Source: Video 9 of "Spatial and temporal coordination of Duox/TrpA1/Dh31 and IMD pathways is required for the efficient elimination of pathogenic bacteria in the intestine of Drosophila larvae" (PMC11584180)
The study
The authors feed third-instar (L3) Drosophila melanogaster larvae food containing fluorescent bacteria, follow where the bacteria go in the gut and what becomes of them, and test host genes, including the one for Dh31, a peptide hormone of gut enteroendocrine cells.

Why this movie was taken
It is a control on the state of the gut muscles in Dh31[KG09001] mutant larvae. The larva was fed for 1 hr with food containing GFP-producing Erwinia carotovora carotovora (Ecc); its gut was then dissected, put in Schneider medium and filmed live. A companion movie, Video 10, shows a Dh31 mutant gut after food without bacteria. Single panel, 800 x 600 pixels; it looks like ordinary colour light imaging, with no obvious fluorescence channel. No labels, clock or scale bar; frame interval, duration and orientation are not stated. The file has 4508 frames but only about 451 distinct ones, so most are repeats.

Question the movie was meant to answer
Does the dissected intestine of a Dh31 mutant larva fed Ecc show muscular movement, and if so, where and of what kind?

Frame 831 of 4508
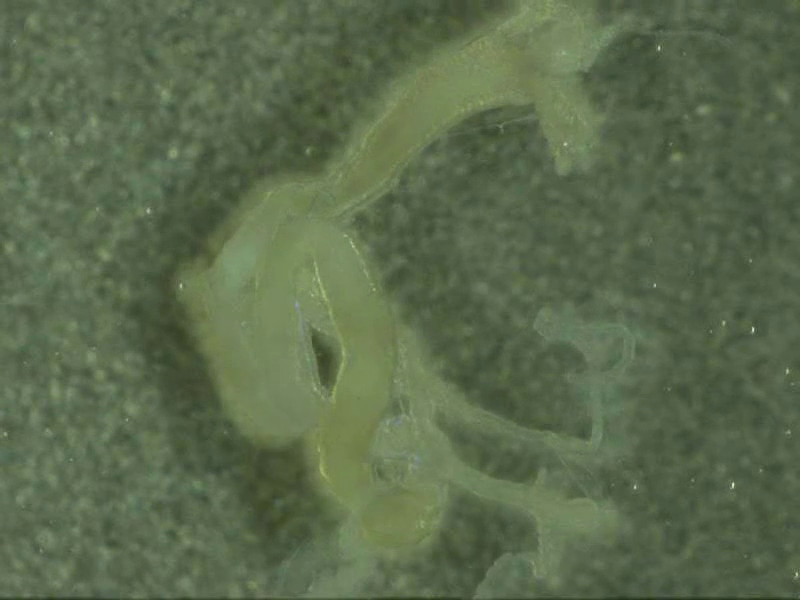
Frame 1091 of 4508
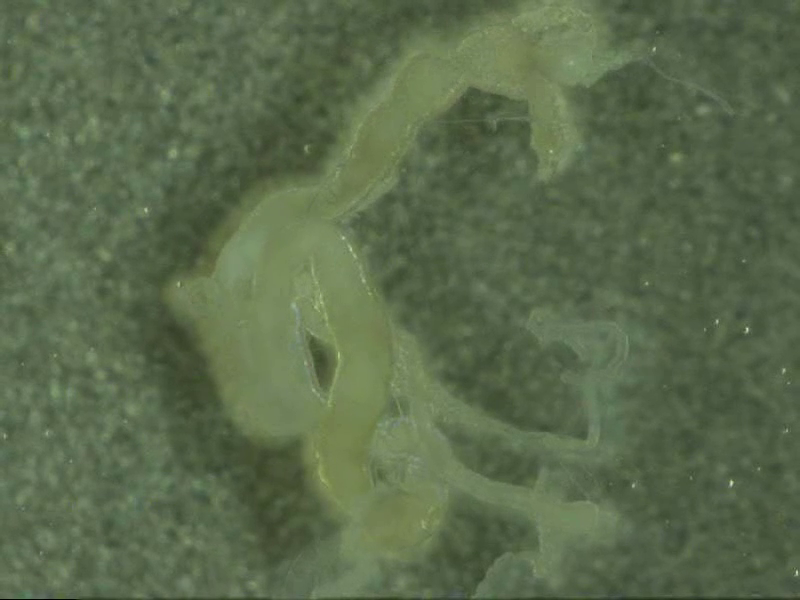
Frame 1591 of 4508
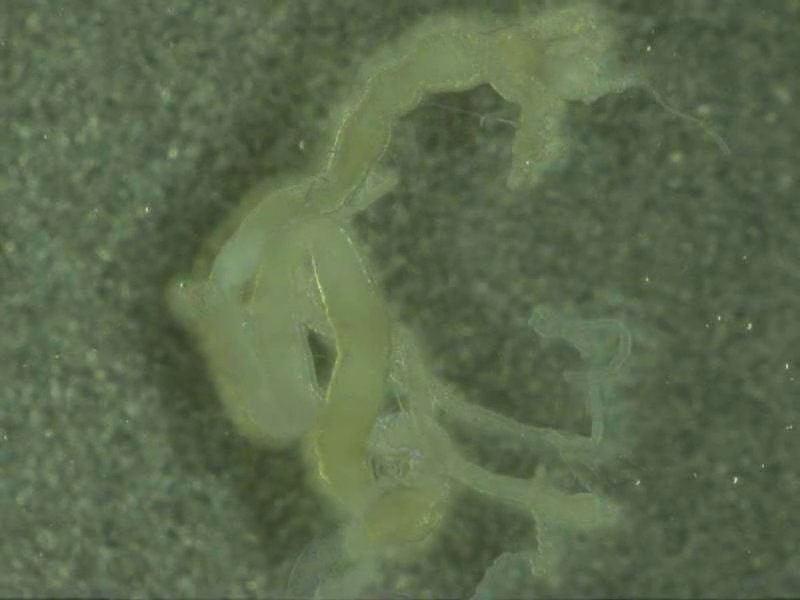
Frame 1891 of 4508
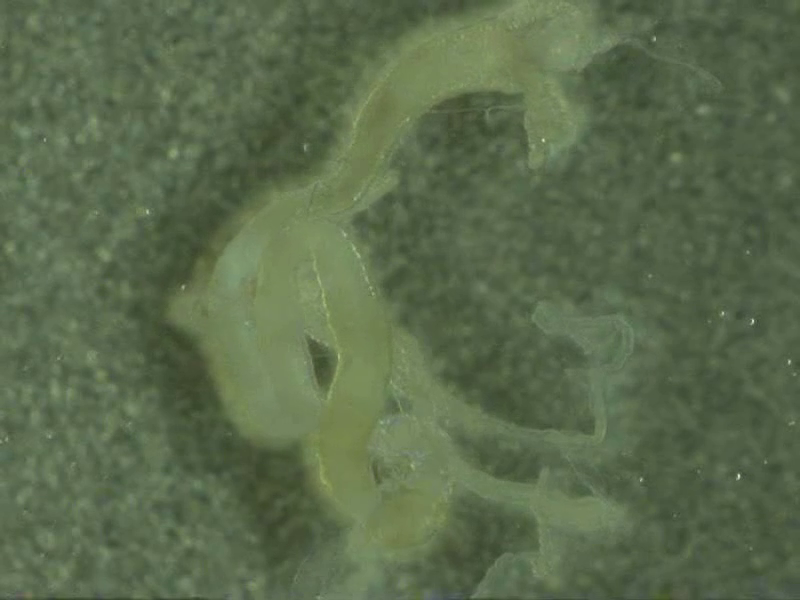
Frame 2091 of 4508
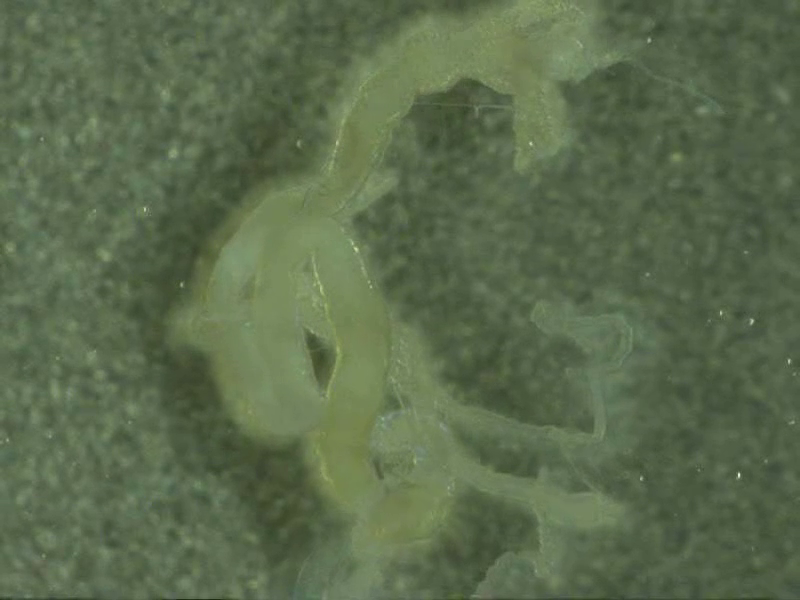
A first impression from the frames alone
The coil fold is a slow, reversible deformation whose site moves along the loop in the direction away from the anterior limb. Seen: the outer coil has only a slight corner in early frames (1, 331, 643). It carries a clear point at 901, is smooth again at 1543, and is pointed again at 1591. From about 1800 the point lies progressively further along the outer loop (compare 901, 1801, 2058, 2829, 4372). The notes treat its position as fixed after about 2040, but the sheets suggest slower onward creep. The point changes while the anterior limb rests, so limb beats do not drive it directly. Inference: this could be a slow migrating ring contraction, much slower than the limb waves and with a different control, or a hidden loop sliding under tension. If it is contraction, this gut runs two motor patterns at very different speeds without normal Dh31 signalling.

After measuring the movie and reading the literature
A gut fold that advances and springs back
In one dissected fly-larva gut, a fold in the coiled midgut moved over wall that stayed in place, sprang back and uncovered that same wall three times, then advanced a fourth time and stayed there; whether muscle drives it was not tested.

What could not be tested comes first: this movie has no muscle signal, no focal series and no wild-type partner, so neither the cause of the fold nor its dependence on Dh31 or bacteria can be judged. It is one fold in one gut.

The observation itself is sound. A bulge 24-30 px proud of a steady outline appears on the outer coil while the stage stays still. It moves away from the anterior limb in runs, falls back near 945, snaps back between 1249 and 1257, wavers until about 1560, advances more slowly to 2000 and is nearly parked from 2300. So it is reversible and migrating, as the reader said, but the returns are fast and most of the travel is early.

The reader asked whether wall landmarks travel with it. Just ahead of it they do not: one patch keeps its pattern in every sampled frame from 641 to 2900. As the fold crosses another patch the pattern vanishes, and it came back in its original place in three of four coverings; after the fourth the fold stayed. The restored match clearly beats mismatched templates. Hence the downstream loop is not sliding; something is covering it or it is being tucked under. Later in the movie the coil does shift, by 10-15 px.

Two explanations are nearly tied. In the first, the tube folds over or telescopes with itself, as in early intussusception, recoils while elastic, then lodges. A sharp late lip and a bulged, unpinched site fit, but upstream texture is clearly carried forward in only one of three advances. In the second, a deeper loop slides across the coil. Late partial reappearance of the covered pattern behind the fold favours it. A simple ring contraction fits poorly.

Limb beats matter more than the reader, or my first draft, allowed: resets coincide with stronger limb motion than expected (p=0.024; 5 of 10), though the clean reset at 1257 does not. Beats may shake the fold loose. The claim of two motor patterns is not established.

Video 10 shows no such fold. The source-paper passages mention only strong contraction waves. Its Figure 6-figure supplement 2B shows a static waist at a muscle attachment in a fixed Dh31 gut, a possible site but no test. LaJeunesse 2010 counted contractions in the same mutant; a recoiling, lodging fold is what remains new, as a case of a known kind. Straightened, sparsely marked guts with a muscle relaxant would decide.

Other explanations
1. A deeper loop or bend sliding across the coil (about 37%). For: overlapping loops; predicts covering and exact restoration; partial reappearance upstream late. Against: the outer rim looks continuous before onset and the lip looks part of the coil. Essentially tied with the leading reading.
2. Pull or release by the beating anterior limb (about 12% as the main cause; plausible trigger of resets under 1). For: reset groups fall at greater limb motion than chance (mean 3.63 against 3.08, circular-shift p=0.024; 5 of 10 above the 80th percentile), including 945, 1361, 1481 and 1545. This corrects my earlier dismissal. Against: the largest clean reset of the second run, 1257, has ordinary limb motion (2.4); 1 of 32 continuous cross-correlations passes p<0.05, with an imperfect limb tracker; run 1 advances faster with the limb quiet (2.24 px/step) than active (-1.89), run 3 equally (1.15 and 1.25).
3. Travelling ring contraction (about 9%). For: forward runs and sudden release. Against: site bulges, then parks for about half the file.
4. Artefact, drift, focus (about 2%): excluded by checks.
Explant ageing or handling may underlie any of these.

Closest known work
Nearest opened: PMC2933646 (LaJeunesse 2010; passages). Same larval midgut and allele: junction contractions 10.7 per minute in controls, 1.6 in Dh31[KG09001]; describes a valve, bend, twist and muscle tethers. Left as new: a fold that advances, recoils and lodges; not in the passages read, and its supplementary movies were not seen.
PMC12618367 (passages): computer model of human ileum in which circular contraction with longitudinal relaxation causes invagination. Same kind of shape change, but simulated.
PMC6138423 (passages): adult fly longitudinal spasms and 13-18% midgut shortening after bacteria; no moving fold in the passages read.
PMC9275821 (abstract only): embryonic gut constrictions. Human intussusception reports: abstracts only.

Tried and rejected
Tracks of internal bright landmarks and of the mid limb failed (NCC 0.38-0.64) and were dropped. Limb width/centre kymograph fails in several stretches. Step positions before about 600 are noise. Deep-band (25-50 px) flow was poorly matched and unusable. Rejected: that resets are independent of limb beats (a check goes against it); that the fold creeps steadily after 1800; that two motor patterns are shown. No real-time rates: the interval is not stated.

